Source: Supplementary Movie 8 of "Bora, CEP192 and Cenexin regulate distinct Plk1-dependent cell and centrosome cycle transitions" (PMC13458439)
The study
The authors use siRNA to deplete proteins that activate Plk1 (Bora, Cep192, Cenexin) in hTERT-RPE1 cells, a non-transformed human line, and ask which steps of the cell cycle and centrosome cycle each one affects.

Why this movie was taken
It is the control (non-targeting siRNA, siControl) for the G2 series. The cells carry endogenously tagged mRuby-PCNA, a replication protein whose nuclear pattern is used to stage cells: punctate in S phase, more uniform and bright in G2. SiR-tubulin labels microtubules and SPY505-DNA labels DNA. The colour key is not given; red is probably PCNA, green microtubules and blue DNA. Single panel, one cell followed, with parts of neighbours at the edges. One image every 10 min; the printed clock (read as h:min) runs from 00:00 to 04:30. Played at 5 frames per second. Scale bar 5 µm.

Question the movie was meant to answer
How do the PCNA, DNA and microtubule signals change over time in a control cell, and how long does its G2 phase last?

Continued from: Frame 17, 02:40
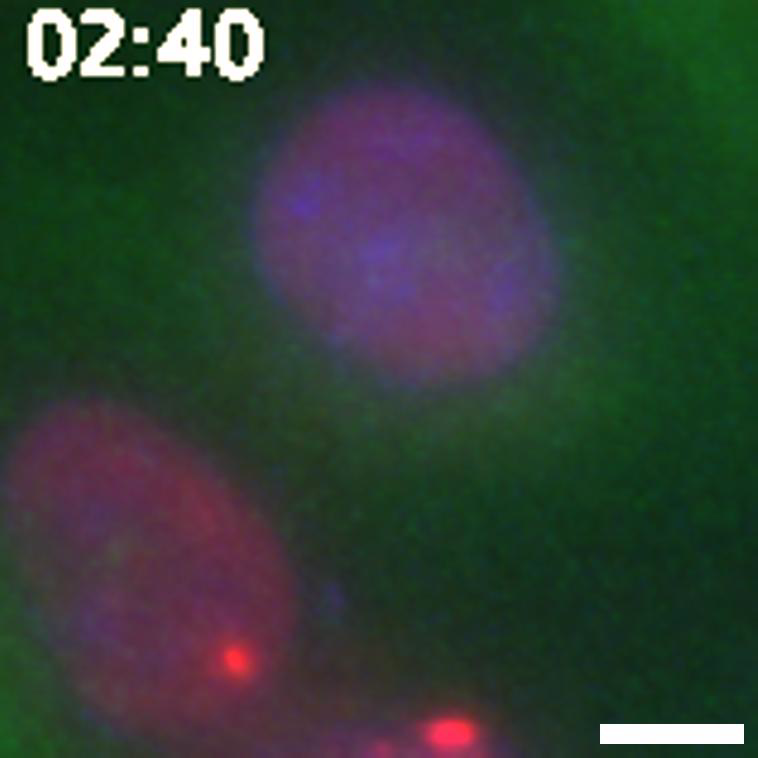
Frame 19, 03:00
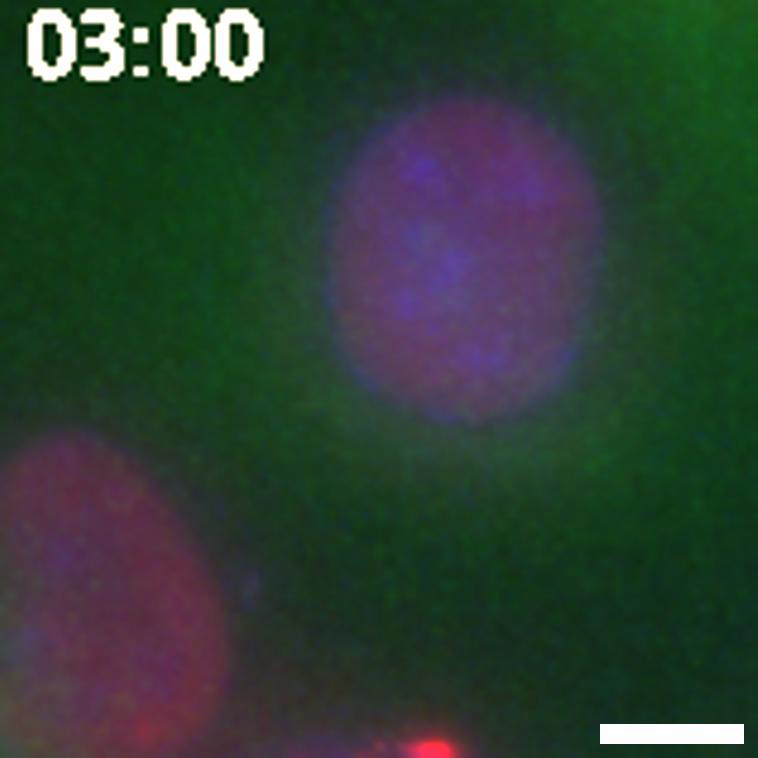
The neighbour is completing replication and reaching the S/G2 boundary. Its last bright PCNA focus dims sharply by 02:50, and at 03:00 only a weak smudge remains within the diffuse nuclear pool. The final heterochromatin domain therefore probably finished within about 20 minutes, much as in the tracked cell, with clamps unloaded as its forks converged. Another neighbour keeps a bright focus, arguing against bleaching, though the finishing nucleus moves about 2 µm and tilt could exaggerate the loss.

The tracked cell remains in G2, about 150–160 minutes after bulk replication ended, with diffuse PCNA and no resolved aster. Its nucleus turns roughly 45–50° over 20 minutes, its fastest sustained turning so far, and shifts about 2 µm away from the finishing neighbour. Dense chromatin spots turn with it and look slightly clearer, but no threads appear, so this is not condensation. Stronger or less balanced microtubule-motor pulling on the envelope is possible; these markers cannot tell whether rising Plk1 or Cdk1 activity contributes.

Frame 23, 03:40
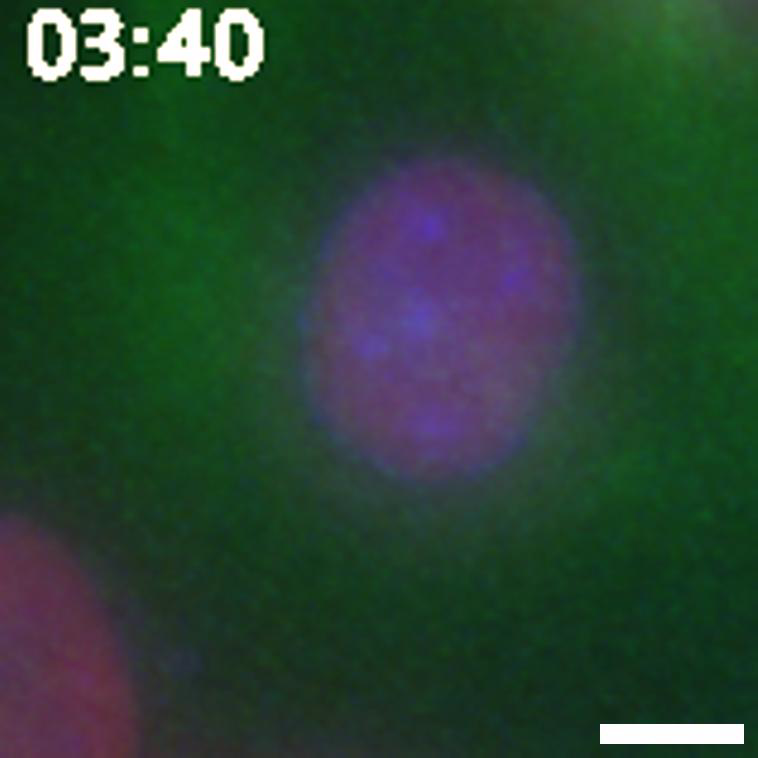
The tracked cell remains in G2, about 190–200 minutes after bulk replication ended, with diffuse PCNA and no clear step toward mitosis. Its nucleus first turns a further 30° or so by 03:20, completing a one-way turn of roughly 160° since 01:10 that has carried a dense chromatin spot from one end of the nucleus to the other. It then reverses by about 30° by 03:30 and resumes the original direction by about 20° by 03:40. Shared drift could contribute to the nucleus's 2 µm shift but not to this turning and reversal, which probably reflect changing balances of cytoskeletal force on an intact envelope. The spots sharpen and soften between frames while nuclear size holds, so this is not condensation.

Microtubule haze strengthens on one flank from about 03:20, away from the nucleus, and a soft tubulin spot lies just outside the opposite flank at 03:20. Reorganization of the network or a change in cell thickness could explain the haze. The spot could be a centrosome, but it is weak and not clearly sustained, so neither can be read as centrosome maturation.

The neighbour's last PCNA smudge has gone and its visible nucleus is diffuse, supporting G2 entry around 03:00–03:10, although much of the nucleus has left view.

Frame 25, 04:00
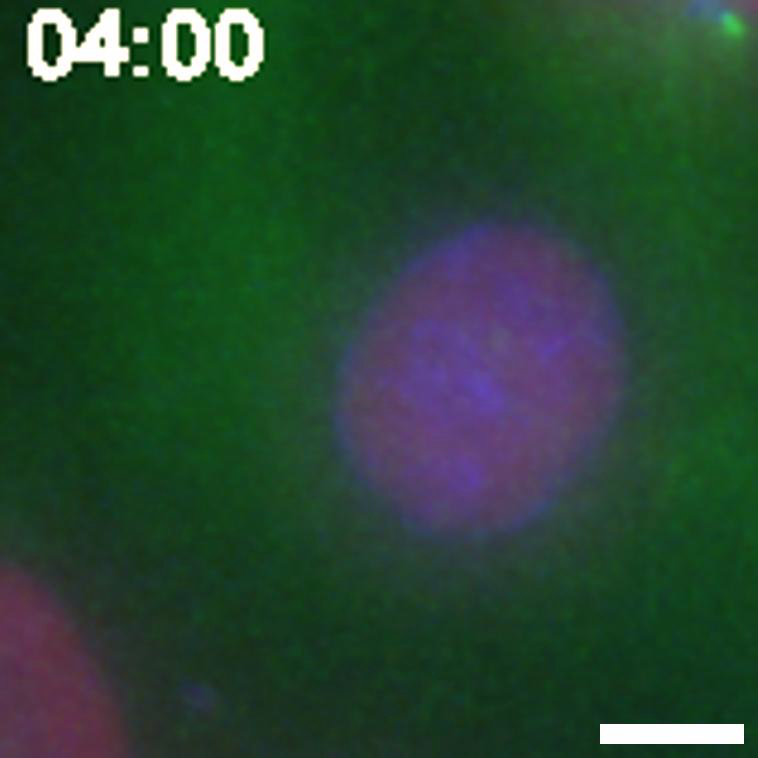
The tracked cell is still in G2, about 210–220 minutes after bulk replication ended. PCNA stays diffuse and confined to the nucleus, so the nuclear envelope is still a working barrier. Its chromatin pattern is less familiar, though: the spots can mostly be followed to 03:50, but by 04:00 they give way to fainter, more numerous patches that no longer match with confidence. This could be the first reorganization before prophase, but the long axis also swings by roughly 20°, so tilt or focus may explain it. No chromatin threads appear. A small tubulin point overlies the nucleus at 04:00, away from the dense chromatin spots; it could be a centrosome above or below the nucleus, though it has no visible aster. The nucleus shifts about 2.5 µm; after 03:50 the neighbour that recently finished S phase moves the same way along one axis, so drift probably contributes.

A different region gives the strongest microtubule structure so far: a compact, bright tubulin focus beside DNA in a cell at the field edge. It could be a mitotic spindle pole, a centrosomal aster or a midbody remnant; too little of the cell is visible to decide.

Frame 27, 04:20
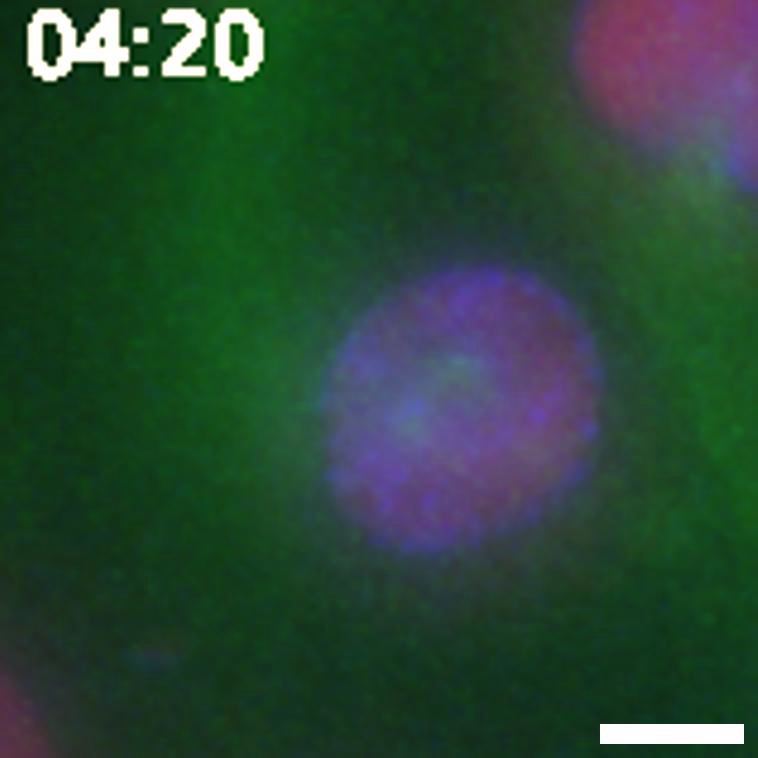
The tracked cell is probably passing from late G2 into early prophase, about 230–240 minutes after bulk replication ended. Its chromatin becomes grainier by 04:20, with small DNA-dense beads along the nuclear rim, while the nucleus becomes slightly smaller and rounder. In other cells, condensin begins compacting chromosomes at this stage as cyclin B–Cdk1 activity rises. PCNA remains nuclear, so the envelope has not visibly broken down.

Microtubules now show their strongest local structures so far in this cell: two tubulin foci on opposite sides of the nucleus, about 10 µm apart, at 04:10, then two foci only about 3 µm apart overlying the nucleus at 04:20. The 04:10 pair fits separated centrosomes whose asters strengthen as Plk1 promotes maturation. If the 04:20 foci are the same pair, the centrosomes came closer together. In human U2OS cells, late-G2 and prophase centrosome separation is reversible, with opposing forces pushing centrosomes toward the centre of the nucleus's underside (PMC7262599). Ten-minute sampling cannot prove the foci are the same, and focus could contribute. The granular chromatin makes the 04:00 change look more like the start of reorganization.

The edge neighbour now shows a nucleus retaining PCNA, which weakens the spindle-pole interpretation of its adjacent tubulin focus.

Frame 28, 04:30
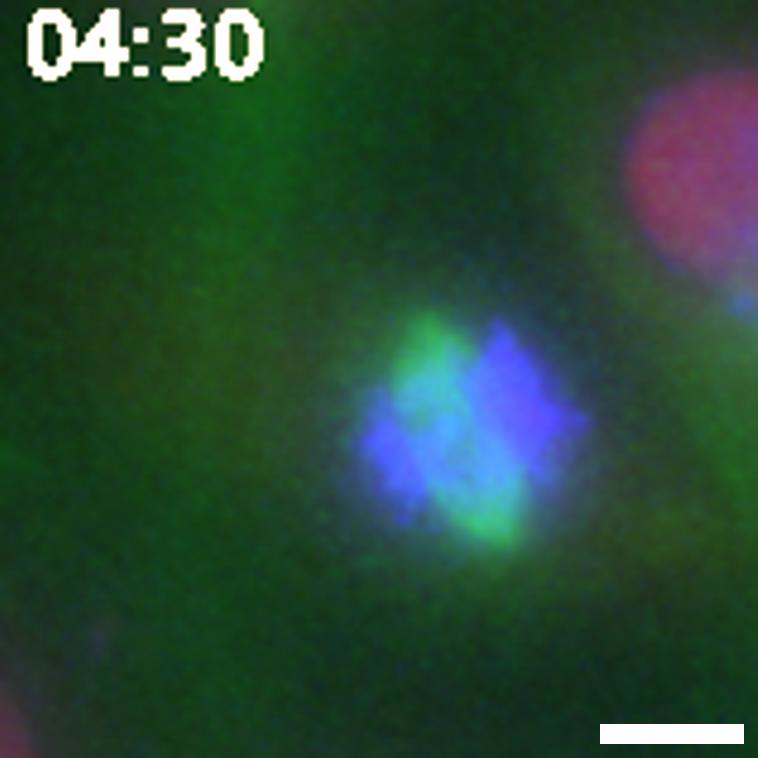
The tracked cell has entered mitosis and is in prometaphase, so its G2 lasted about 4 hours, from 00:20–00:30 to nuclear envelope breakdown between 04:20 and 04:30. If the faint puncta seen until 01:10 were still replication, the strictest count would be just over 3 hours. PCNA no longer fills a nucleus and its signal rises in the cytoplasm well away from the chromosomes, while the edge neighbour keeps its nuclear PCNA, so the clamp has dispersed rather than bleached. A residue over the chromosomes follows the DNA so closely that it may be spillover from the now very bright DNA stain. Chromosomes are strongly compacted with ragged, arm-like edges, which confirms the graininess at 04:20 as prophase.

Microtubules form a compact bipolar spindle about 8–9 µm long. Chromosomes flank its axis on both sides and overlap its middle, leaving the poles clear. This fits the ring-like arrangement known from other human prometaphase cells, and the position beside the axis argues against anaphase. The tubulin foci at 04:10 and 04:20 were therefore probably centrosomes; the poles now lie much farther apart than the 3 µm between the 04:20 foci. Such rapid assembly is what active Cdk1 and Plk1 would support, though neither is measured. Alignment and segregation fall beyond this movie.

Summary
PCNA clamps polymerases onto DNA, so its foci mark active replication domains, and their loss marks G2 entry. The tracked cell's strong foci faded between 00:10 and 00:30, probably as converging forks released their clamps; two much fainter puncta lasted until 01:10. For the next hours PCNA stayed diffuse, chromatin uncondensed and microtubules mostly hazy, while the intact nucleus turned and shifted. Cyclin B–Cdk1 and Plk1 activity normally rises gradually during G2 (PMC12008674), but no marker here reports it.

From 04:00 the chromatin pattern changed. At 04:10 two tubulin foci, probably centrosomes, lay on opposite sides of the nucleus. By 04:20 chromatin was granular and two foci overlay the nucleus, consistent with prophase. By 04:30 PCNA had spread into the cytoplasm, so the envelope had broken down, and compacted chromosomes surrounded a bipolar spindle 8–9 µm long: prometaphase.

A neighbour went from many PCNA foci at 02:00 to one by 02:40 and almost none at 03:00, repeating the S-to-G2 transition.

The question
The movie answers clearly for this one cell. PCNA goes from foci (00:00) to diffuse (00:30, apart from two faint puncta until 01:10), then leaves the nucleus (04:30). DNA stays smooth with a few dense spots until about 04:00, turns granular by 04:20 and is fully compacted at 04:30. Microtubules remain a haze with at most a faint tubulin point over the nucleus until distinct foci appear at 04:10–04:20, then form a bipolar spindle at 04:30.

G2, counted from loss of the strong foci to envelope breakdown, lasted about 4 hours (3 h 50 to 4 h 10 at this sampling). Counted to visible prophase, it was about 3.5–4 hours. If the faint puncta were replication, G2 would shrink to 3 h to 3 h 20. The study's Cep192-depleted and Bora-depleted G2 movies also open on the last foci, which are gone by 00:30. The Cep192-depleted cell forms a spindle by 04:10, much like this control, whereas the Bora-depleted cell keeps nuclear PCNA until at least 16:40. One cell each gives no spread.

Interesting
First, the G2 nucleus turns about 160° in one direction between 01:10 and 03:20, unevenly and fastest after 02:20, then reverses by about 30° at 03:30. Fluctuating motor pulling on the envelope could explain this. I am confident of the turning, not of its cause or G2 specificity. Compare G1, S and G2 cells, with dynein inhibited or LINC disrupted.

Second, the neighbour finishes S phase with one dominant PCNA focus, which sharpened from a diffuse patch around 02:00, brightened as others faded and lasted until about 02:50. One heterochromatin domain may be consistently last and set G2 entry. Confidence is moderate, since the nucleus also moved and tilted. Image z-stacks with centromere, satellite-DNA or inactive-X labels.

Third, the tubulin foci are about 10 µm apart at 04:10, about 3 µm apart at 04:20, and the spindle is 8–9 µm long at 04:30. The centrosomes therefore probably separated before envelope breakdown and may then have come back together. In human U2OS cells, separation before breakdown is reversible, with forces pushing centrosomes toward the nuclear centre (PMC7262599). Confidence is low to moderate because the foci cannot be proved to be the same pair. Image a centrosome marker every minute, with Plk1 or Eg5 inhibited late in G2.

